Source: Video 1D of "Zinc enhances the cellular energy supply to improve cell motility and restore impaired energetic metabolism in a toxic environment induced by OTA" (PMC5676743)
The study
The authors culture human embryonic kidney HEK293 cells with or without added zinc and with or without ochratoxin A (OTA), a toxin used as a model of toxic stress, and examine cell movement, shape, viability and energy metabolism.

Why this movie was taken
It is one of four recordings (1A to 1D) of live, unfixed cells, matching four groups: control, 50 µM ZnSO4, 25 µM OTA, and OTA plus ZnSO4, each treated for 24 h. The caption does not give the treatment; by file order 1D is probably OTA plus ZnSO4, but this is unsure. Imaging is label-free digital holographic microscopy (HoloMonitor M3, 20x, 633 nm laser), shown as a tilted 3D view. There is no fluorescent marker: colour and relief give height, from blue (0 µm) through yellow to red (14.90 µm) on the printed colour bar. The horizontal scale spans 130.8 µm. There are 25 frames; no clock is printed and the frame interval is not stated.

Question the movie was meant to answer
How do the shape, height, attachment and movement of the cells behave over time under this treatment?

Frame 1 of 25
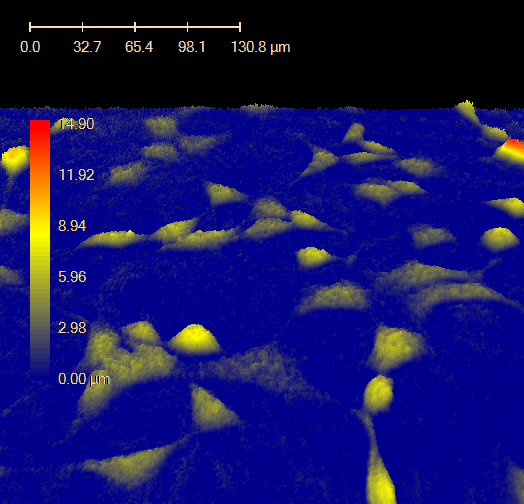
These HEK293 cells are adherent human kidney-derived cells, and each one's shape reflects a balance: integrin adhesions and actin-driven protrusion spread it over the substrate, while actomyosin tension in the cortex pulls it toward a sphere. Holding that balance and moving both consume ATP. In other work, ochratoxin A impairs mitochondria, raises oxidative stress and inhibits protein synthesis, while zinc can support antioxidant defences such as metallothionein. The movie therefore asks whether cells keep their grip, spread shape and motility, probably under toxin plus zinc, though the treatment is not confirmed.

At this moment most cells are attached and spread. They form a sparse, subconfluent population of spindle-shaped and triangular cells about 3–6 µm high, several drawn out into thin processes that reach toward neighbours. One cell is very thin, near 2–3 µm, and so broadly spread, beside a cluster whose members touch. A few cells are compact domes: one by that cluster rises to about 9 µm, and one at the edge of the field nears the top of the scale. These may be rounding for mitosis or losing adhesion under stress; height is inferred from optical phase, so denser contents could also add to it. A single frame cannot separate these possibilities or show movement.

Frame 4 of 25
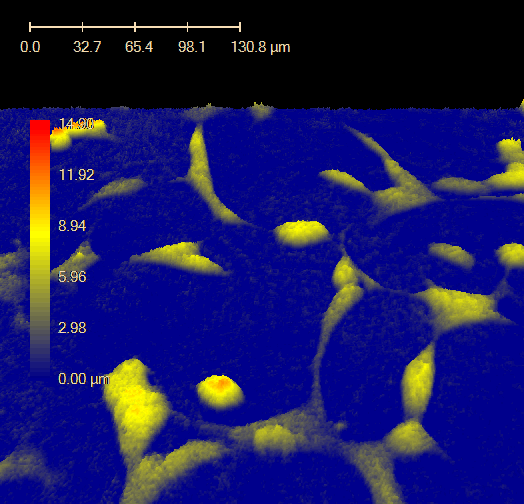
The cells are actively remodelling their grip: they extend, pull on neighbours and let go, which requires working actomyosin and adhesion turnover. The whole field also shifts, probably from stage movement, so I judge motion only between neighbours.

The dome beside the cluster first draws out tapered ends, one reaching the cluster, but its body stays about 9 µm high; it then withdraws both ends and rounds to about 11 µm. It therefore regained contacts at its edge without flattening, which argues against steady loss of adhesion. The new rounding could be mitotic entry or stress-related retraction; respreading or division would help tell them apart.

The cluster draws together and thickens step by step from about 5 to 9 µm, so its cells are probably contracting or piling up as cohesion outweighs spreading. The thin, broad cell narrows into a strip, joined to a neighbour's lengthening process, and the concave edges suggest tension across the contacts. Most other cells remain attached and elongated, so motility persists, though this alone cannot show that zinc sustains it.

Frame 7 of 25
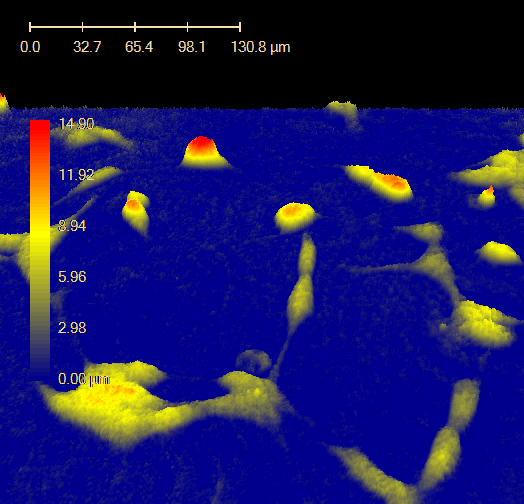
Some of these cells are now proliferating, so the rounding seen earlier next to the cluster was very probably mitotic entry rather than stress-related retraction. That dome is replaced by two smaller, touching domes. These then separate and flatten, one becoming a spindle beside the cluster and the other joining the thin strip. In other cells, mitosis dismantles most focal adhesions and stiffens the cortex under osmotic pressure, then daughters rebuild their adhesions; the fast respreading here fits that.

A second cell, at the far end of the strip, repeats the sequence: the spindle rounds to about 10 µm, becomes a round pair, and afterwards only spread cells remain there. Farther back, one triangular cell rounds to the top of the scale, then lowers to about 11 µm as a two-lobed teardrop, possibly dividing, while another retracts its long processes and reaches the top of the scale, its fate open. Across from them, a spindle and a triangular cell come together and round into one elongated, two-lobed body about 12 µm high; those lobes are probably two neighbours, not daughters.

The central dome stays compact without dividing. The cluster remains thick but attached, and a flat disc about 2 µm high appears at its edge.

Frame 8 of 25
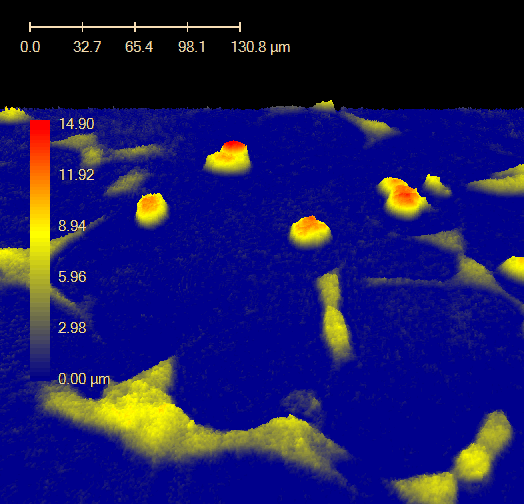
Contact release and rounding dominate this interval. The two-cell strip lets go of the cell beside the cluster: its long, thin process is gone and it now ends bluntly, with both cells still attached to the substrate. Probably the adhesion at the tip failed or was dismantled, and actomyosin then drew the process in. The flat disc stays at the cluster's edge, separate from the strip.

The cluster itself does the opposite. One member extends a pointed protrusion into open space, the peak drops slightly, and the bridge to its neighbour thickens, so its earlier contraction was not one-way and its cells can still push out.

The tall cell at the back, whose fate was open, now has two unequal lobes. This favours division, but a large bleb or an overlapping neighbour would look similar. The two-lobed teardrop cell loses both its taper and its second lobe and becomes one dome about 11 µm high, which weakens the division reading there. The joined pair across from it becomes more compact and rises to about 13 µm, while the central dome rises to about 12 µm undivided, so mitotic delay or weakened adhesion remains possible for it.

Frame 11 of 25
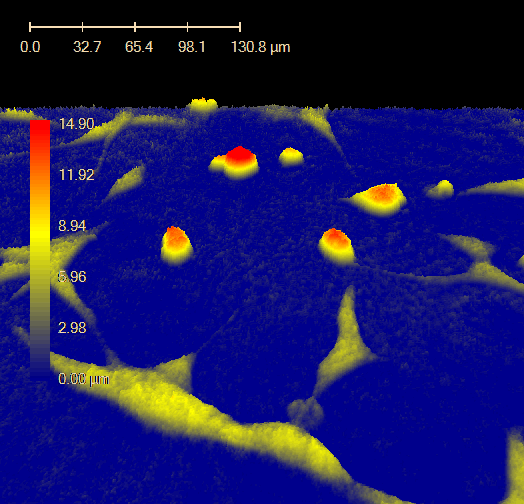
The cells rebuild contacts they had just lost. The strip beside the cluster grows a taper at its blunt end, then draws it into a thin process reaching the flat disc at the cluster's edge, while its outline becomes triangular. Its detachment was therefore brief, as expected if actin-driven protrusion and new adhesions still work. The cluster relaxes into a long band about 6–8 µm high, and a fine filament lengthens from its pointed protrusion, probably a filopodium exploring the substrate or a retraction fibre.

The rounded cells keep changing shape without settling. The central dome stretches into a spindle beside its neighbour's long process, then rounds again to about 13 µm, which argues against mitotic delay and for unstable adhesion. The tallest cell does likewise: it lowers to about 10–11 µm and spreads a short tail, then returns to the top of the scale, again with unequal lobes, so its lobes were not a committed division. The former teardrop cell becomes two-lobed, then a single dome again. The joined pair across the field overlaps as one tapering body. A small spindle beside the tallest cell rounds to about 10 µm.

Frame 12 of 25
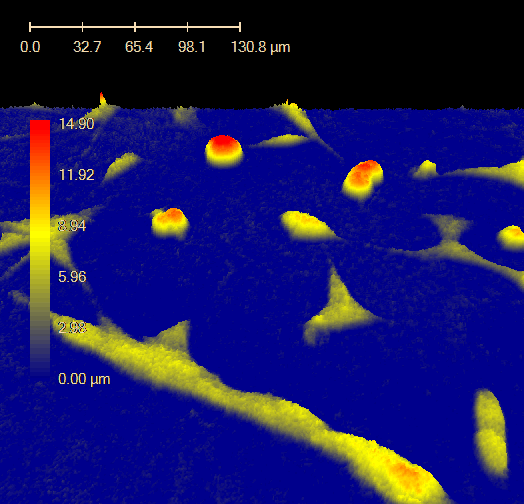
Retraction of fine processes and reshaping of rounded cells dominate this interval, again without clear daughter formation. The triangular cell beside the cluster has lost its rebuilt contact: its thin process is now a short, blunt lobe set back from the cluster. The flat disc has left the cluster's edge; since it lay there while this cell was detached, it was a separate body, and a flap of the same 2 µm height at the lobe's end suggests that it came away with the cell. The cluster's filament is no longer visible, though its pointed base persists, suggesting a transient probe or failed retraction fibre. At the far end of the band, a thicker member about 10 µm high comes into view.

The central dome lowers to about 9–10 µm and tapers again toward its neighbour's process, so it can still partly respread. The small dome beside the tallest cell appears to flatten back into a spindle. The tallest cell is now a single smooth dome, so its side lobe was probably a bleb or an overlapping neighbour. The former teardrop cell is lobed again, consistent with cortical contractility or blebbing, and the joined pair across from it becomes bean-shaped.

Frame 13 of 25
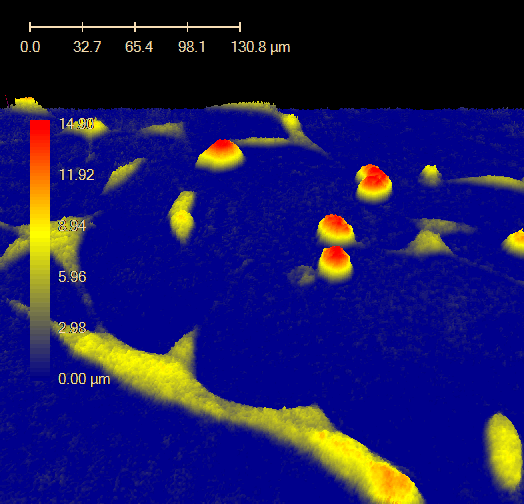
Rounding and respreading now run side by side in neighbouring cells. The triangular cell beside the cluster appears to draw in its corners toward the tip that faced the central dome, going within one interval from about 5–7 µm to the top of the scale. The thin disc, still about 2 µm high, stays beside it. The central dome loses its taper and rises to a similar height. The pair resembles new daughters, but two separate cells were already there, and neither dome is half-sized as a daughter would be. Whether they are entering mitosis or losing adhesion is open.

The bean-shaped body is now two overlapping tall domes, as expected if it formed from two neighbours that met before rounding, although division cannot be excluded. The former teardrop cell lowers to about 9 µm as an elongated, constricted body, either respreading or separating into daughters. The tallest cell broadens its base, so it too is probably regaining adhesion. The cluster keeps its pointed protrusion and forms a second low lobe beside its thick end member, still attached and able to extend.

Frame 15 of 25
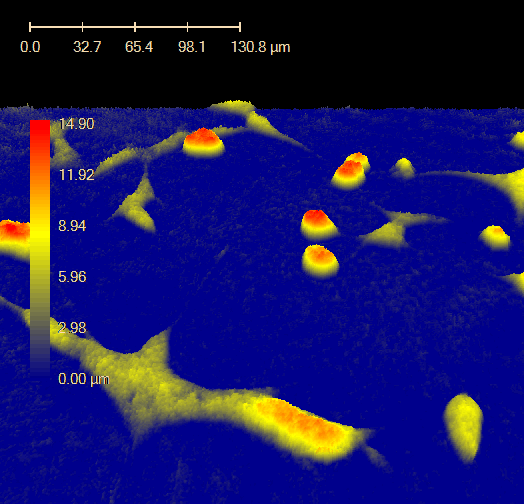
Rounding is again reversible: some cells regain their grip as others give it up. The former teardrop cell flattens from about 9 to about 6 µm, becoming a forked, spread body that sends a thin process toward the spindles behind it. Its dome stage therefore did not mean lasting detachment, although the fork could also be two daughters still in contact. The thin disc is gone from the central pair; a similar flat patch appears briefly beside the forked cell, so it may be loose material.

In the cluster, the member with the pointed protrusion spreads broadly and draws out a second point on its opposite side, so protrusion and new adhesion now outweigh its contraction. Its partner stays thick, near 11 µm, but extends a fine process at its free end.

The broad triangular cell facing the cluster does the reverse, thickening first and then withdrawing its corners and strand to become a dome near 14 µm, either entering mitosis or losing adhesion. The central pair remains round and separate, and the bean-shaped pair stays two-lobed without spreading. The tallest cell has lost its broadened base, so my reading of regained adhesion was premature.

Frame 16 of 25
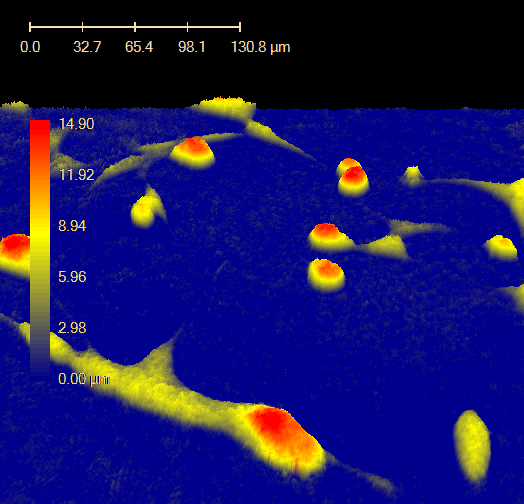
Contraction regains the upper hand in the cluster while its distal adhesions hold. The broadly spread member withdraws the point it had just drawn out and narrows to a band, but keeps its opposite one. Its partner shortens and thickens from about 11 µm to the top of the scale, above 14 µm. The partner's fine process lengthens mainly because the body pulls back: relative to neighbouring cells, its tip hardly moves. It is therefore probably a retraction fibre held by surviving adhesions, which changes my reading of it as active extension. The rounding could be mitotic entry or stronger actomyosin tension.

The forked cell also loses its spread: its front part rounds to about 9–10 µm beside a small thin wedge, so its respreading was brief, and whether this is one cell or two remains open. In contrast, one of the central domes draws out a taper that reaches the neighbouring triangular cell, showing that it can still protrude. The bean-shaped pair stays overlapped without spreading, so division is still unproven.

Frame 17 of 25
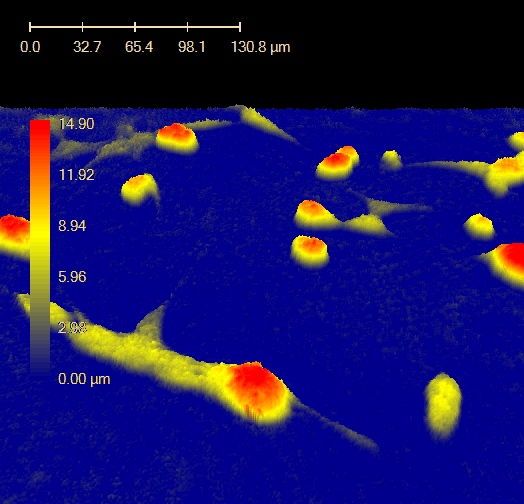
Cortical contraction continues in the cluster, and at least one distal process outlasts it. The thick partner pulls its elongated body into a more compact dome, still at the top of the scale, while staying joined to the band. Its fine process lengthens from both ends and loses the thicker bead near its tip: the body draws back, and the tip moves outward by about as much relative to neighbouring cells. Active extension therefore now contributes alongside the retraction fibre, so the process can still protrude while its cell body contracts. The neighbouring member's pointed protrusion narrows at its base, probably as actomyosin tension draws lamella back between its remaining anchors.

The former forked cell merges its wedge into one curved body, about 10 µm high with a thin tail, which favours a single retracting cell over two daughters. One central dome, slightly lower, keeps its contact with the triangular cell, which has thickened, so that adhesion is persisting. The bean-shaped pair changes orientation, but neither lobe spreads, leaving division unproven.

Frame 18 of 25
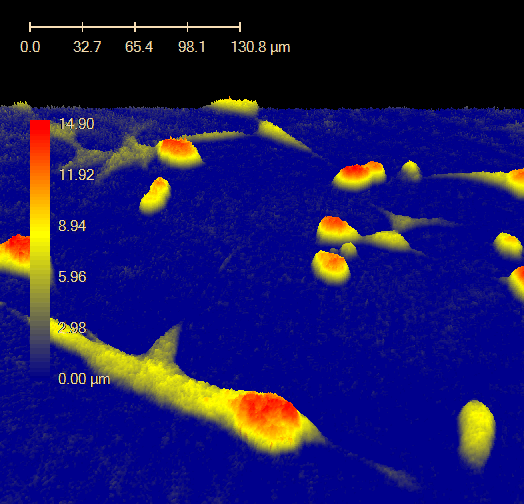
The thick cluster partner begins to ease its contraction while staying attached. Its peak lowers slightly and broadens, to about 13–14 µm, and a wedge of thicker cytoplasm forms at the root of its long process, suggesting early respreading along the remaining anchor rather than progress toward division. Farther out, the process thins almost to the detection limit but ends in a wider, low patch, consistent with a stretched tether holding a distal adhesion. Its tip barely advances relative to the oval cell, so active extension has slowed. The neighbouring member keeps its pointed protrusion.

Two small, low bodies now lie between the central domes. They could be blebs, shed fragments or drifting material; one appearance does not establish cell death. The upper dome keeps its contact with the triangular cell. The former forked cell loses its thin tail and straightens into a compact oblong about 11 µm high, supporting retraction of a single cell. The bean-shaped pair swings round so that its two domes lie side by side, which favours two rounded cells that hold each other better than they hold the substrate; neither spreads.

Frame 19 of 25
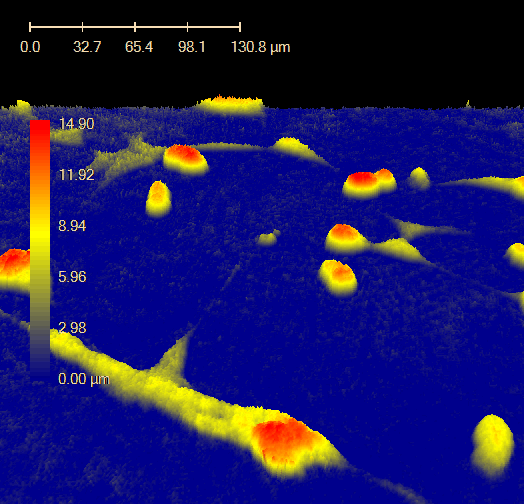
The thick cluster partner continues to respread along its anchored process. The wedge at its root broadens and thickens, while the tall part of the body, still about 13 µm, becomes smaller. Cytoplasm is probably flowing toward an adhesion that held throughout the contraction; the tip now leaves the view, so active extension cannot be judged.

The neighbouring member's pointed protrusion now continues as a faint filament, in line with a streak already present farther out. I earlier took its filament as lost, but part may have persisted near the detection limit, as a thin retraction fibre would. Similarly, the triangular cell keeps its contact with the upper central dome and shows a very thin process nearly reaching the cell at the field's edge.

The small bodies have left the central domes, and a similar pair lies well away, favouring loose material over attached blebs. The former forked cell stays compact, and the bean-shaped pair shows no daughter spreading.

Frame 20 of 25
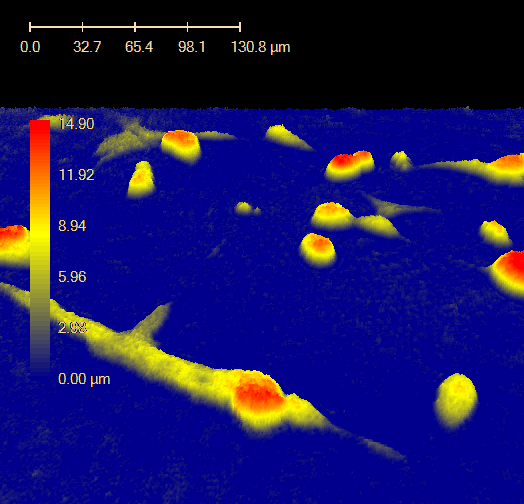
Fine tethers give way across this interval while thicker anchors hold. The cluster member's pointed protrusion loses its filament and its broad triangular base, becoming a narrow, blunt finger. The streak farther out stays behind, so it is probably a retraction fibre remnant on the substrate. Two other links also fail: the dome at the back now has a process that stops short of the spindle it reached before, and the triangular cell's thin process toward the edge cell is no longer visible. That edge cell, back in view, is still a dome near 15 µm with only a short stub facing it. Actomyosin tension probably exceeds the strength of these few adhesions, although strands near the detection limit could persist unseen.

The thick cluster partner keeps its anchored process, whose tip is, if anything, farther out than when last in view. A notch now separates its dome from the wedge, which is about 9 µm high. Cytoplasm moving into a respreading process remains likely, but a separate cell or daughter is possible. The upper central dome flattens by about 2 µm and keeps its contact; the bean-shaped pair remains joined.

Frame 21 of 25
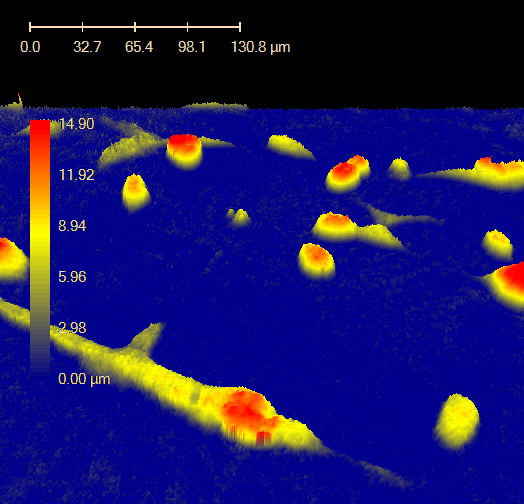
The thick cluster partner remains contracted but anchored: its tall region broadens toward the wedge and fills most of the notch between them. This favours cytoplasm continuous with the process over the separate cell or daughter I had left open, though an overlapping cell is still possible. Its peak is near 14 µm, but upright streaks at its foot suggest phase-reconstruction errors, so the exact height is uncertain. The process tip barely moves relative to the oval cell, so its distal adhesion probably still holds the load.

The neighbouring band thickens modestly, perhaps because cortical tension is redistributing cytoplasm, and keeps its blunt finger. The sharp pit near the junction could be a thin seam or the same imaging error.

At the back, the dome rises from about 12 to 15 µm without regaining its spindle contact, so contraction still outweighs spreading there. Conversely, the upper central dome broadens its link to the triangular cell, reinforcing that contact. The loose pair has swapped orientation, supporting freely moving material. The bean-shaped pair stays joined.

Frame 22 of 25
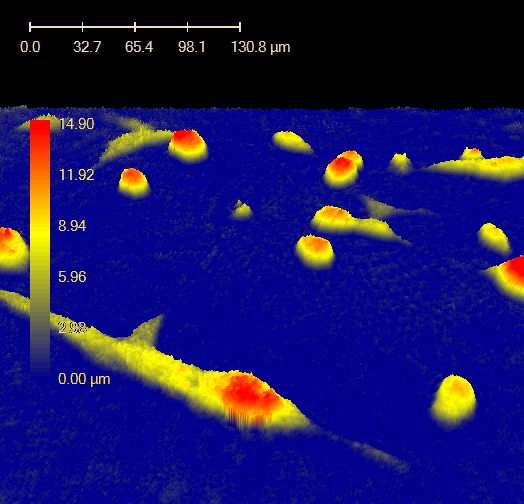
Contraction now exceeds respreading in the thick cluster partner, while its distal adhesion still appears to hold. The wedge at the root of its process merges with the tall region into one smooth cone, further evidence against a separate cell. The cone's end draws back several micrometres while the process tip barely moves relative to the oval cell, so the thin strand lengthens mainly by body withdrawal, as a retraction fibre would. My earlier reading of cytoplasm moving outward to respread now looks premature. The pit at the junction is shallower, and the neighbouring member's blunt finger tapers to a point on a broader base, without a clear advance.

At the back, the dome loses its free process and rounds up, still touching the neighbour on its other side. The former forked cell joins it, drawing its oblong body into a dome that rises from about 11 to 13 µm. An elongated cell at the field's edge does the opposite: its tall part falls from about 13 to 9–10 µm with a small dome visible behind it. It may be respreading, or an overlapping rounded cell may have shifted away.

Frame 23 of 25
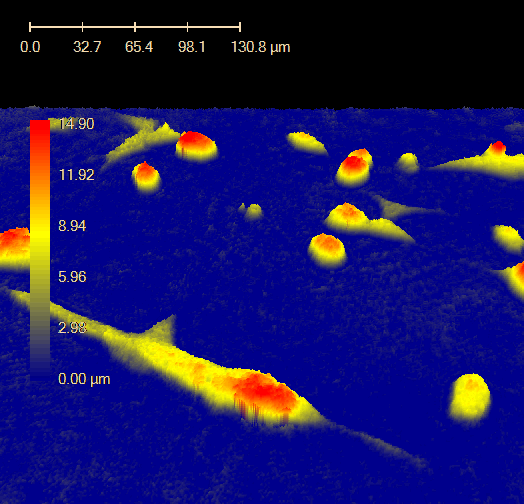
Contraction in the cluster now spreads from the thick partner into the neighbouring band, and the two bodies fill the junction between them. The band thins to a narrow tail beyond its pointed protrusion, while the part nearer the partner thickens, with patches of about 10 µm. Actomyosin tension is probably drawing cytoplasm toward the partner as the tail stays stretched behind. The former pit is nearly gone, so the two are pressed closely together, although phase errors at the partner's foot persist and its peak near 14 µm remains uncertain. The partner's tall region lengthens along the cluster axis, and its thin process remains attached with little change in tip position relative to the oval cell. The neighbour's protrusion keeps its broad base and point.

At the field's edge, the small dome rises to about 14 µm and shifts relative to the elongated cell, favouring a separate overlapping cell over the respreading I considered. The upper central dome keeps its contact, and the bean-shaped pair remains joined without daughter spreading.

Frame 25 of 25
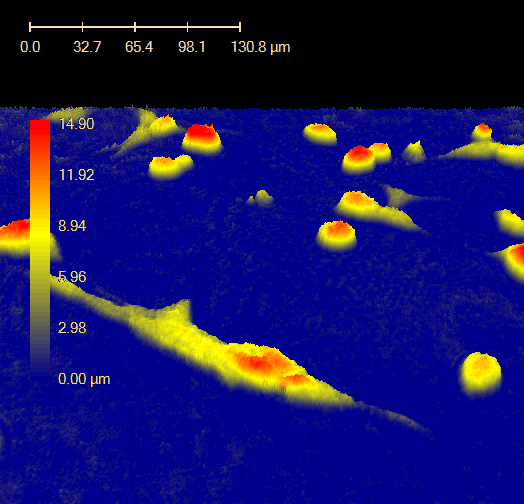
The thick cluster partner now eases its contraction and respreads along its anchored process, reversing the previous trend. Its peak drops from about 14 to 13 µm and its tapered end advances several micrometres, while the tip stays near its earlier place relative to the oval cell. The thin strand therefore shortens mainly because cytoplasm fills its base, so a distal adhesion kept through contraction probably serves as a track for respreading. In other cells, retraction fibres left by rounding guide respreading after division in this way (PMC7614879), but this cell has shown no division. The neighbouring band loses its 10 µm patches, as expected if tension relaxes across both cells, and its protrusion thickens.

At the back, the end of a spindle rounds to about 10 µm, while the former forked cell, a dome near 14 µm, becomes two-lobed and lowers to about 11 µm, by division, blebbing or an emerging neighbour. It was lobed before without daughters spreading, so blebbing or two overlapping cells is at least as likely. The bean-shaped pair swings back to lie side by side, still joined and unspread.

The movie ends with many cells rounded yet still able to regrip. Whether zinc supports this requires comparison with the other groups.

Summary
These HEK293 cells balance substrate adhesion and actin-driven protrusion against actomyosin contraction, and over the movie that balance moves toward contraction. Times are frame numbers, as no interval is given. At frame 1 most cells are spread, spindle-shaped or triangular, and about 3–6 µm high. By frame 4 they reach, pull and let go, and a cluster draws together and thickens. Between frames 4 and 7 at least two cells very probably divide: each rounds, becomes a pair and respreads. From frame 7 rounding often occurs without clear division. Some cells regrip (the tallest cell at frame 9, a central dome at frames 10 and 12, the former teardrop cell at frame 15), while others stay compact. One cluster cell reaches the top of the scale, above 14 µm, at frame 16, remains tethered through a thin process, partly eases at frames 18–19, contracts again at frames 21–23 and respreads by frame 25. Several fine links fail at frame 20. At the end many cells are domes about 10–15 µm high, but none is clearly seen to die.

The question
The movie answers partly. In this view the median height of cell-covered area rises from about 3.4 µm (frame 1) to 7 µm (frames 21–25), and the share above 9 µm rises from about 1% to about 25%, so spreading declines overall, although the view drifts and the same cells are not followed throughout. Attachment weakens but persists: contacts break (frames 8, 12, 20) and re-form (frames 11, 16), and one tether holds from frame 16 to 25. Movement is mainly local extension and retraction; speeds cannot be measured without a frame interval.

The other recordings give context. In 1C cells also round, and further: about 40% of cell area ends above 9 µm and the covered area roughly halves, against a loss of about one seventh here. In 1A and 1B median height ends near 3–4 µm and less than 10% is above 9 µm. If file order gives the treatments, 1C would be ochratoxin A alone and this movie toxin plus zinc, which would fit partial protection of spreading. That remains a guess: there is one drifting field per group, the treatments are unconfirmed, and denser contents could inflate optical height.

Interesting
First, the tethered cluster cell contracts and respreads along the same thin process. Judged against neighbouring cells, the tip moves outward at frames 16–21, by about three-quarters of the oval cell's width, then stays put to frame 25 while the body end withdraws and returns. The tip therefore protrudes before anchoring and may then serve as a respreading track. In HeLa cells, retraction fibre tips stay in place during mitotic rounding but slip when interphase cells detach (PMC10165398); no slip is seen here. I am moderately confident; imaging paxillin and F-actin, then cutting the process by laser, would test this.

Second, early pairs respread quickly (by frame 7), whereas the bean-shaped pair rounds at frame 7 and stays joined, turning but not spreading, to frame 25. It forms where a spindle and a triangular cell came together (frames 5–6), so it is probably two neighbours holding each other rather than sisters. Confidence is low to moderate; a histone reporter, lineage tracking and a cadherin label would distinguish these.

Third, the neighbouring band thickens as its cluster partner contracts and loses its thick patches as it relaxes (frames 21–25), suggesting tension passes between cells. Confidence is low to moderate, as overlap and phase errors could contribute. Traction force microscopy with local myosin inhibition, plus a membrane label to show the boundary, would test it.

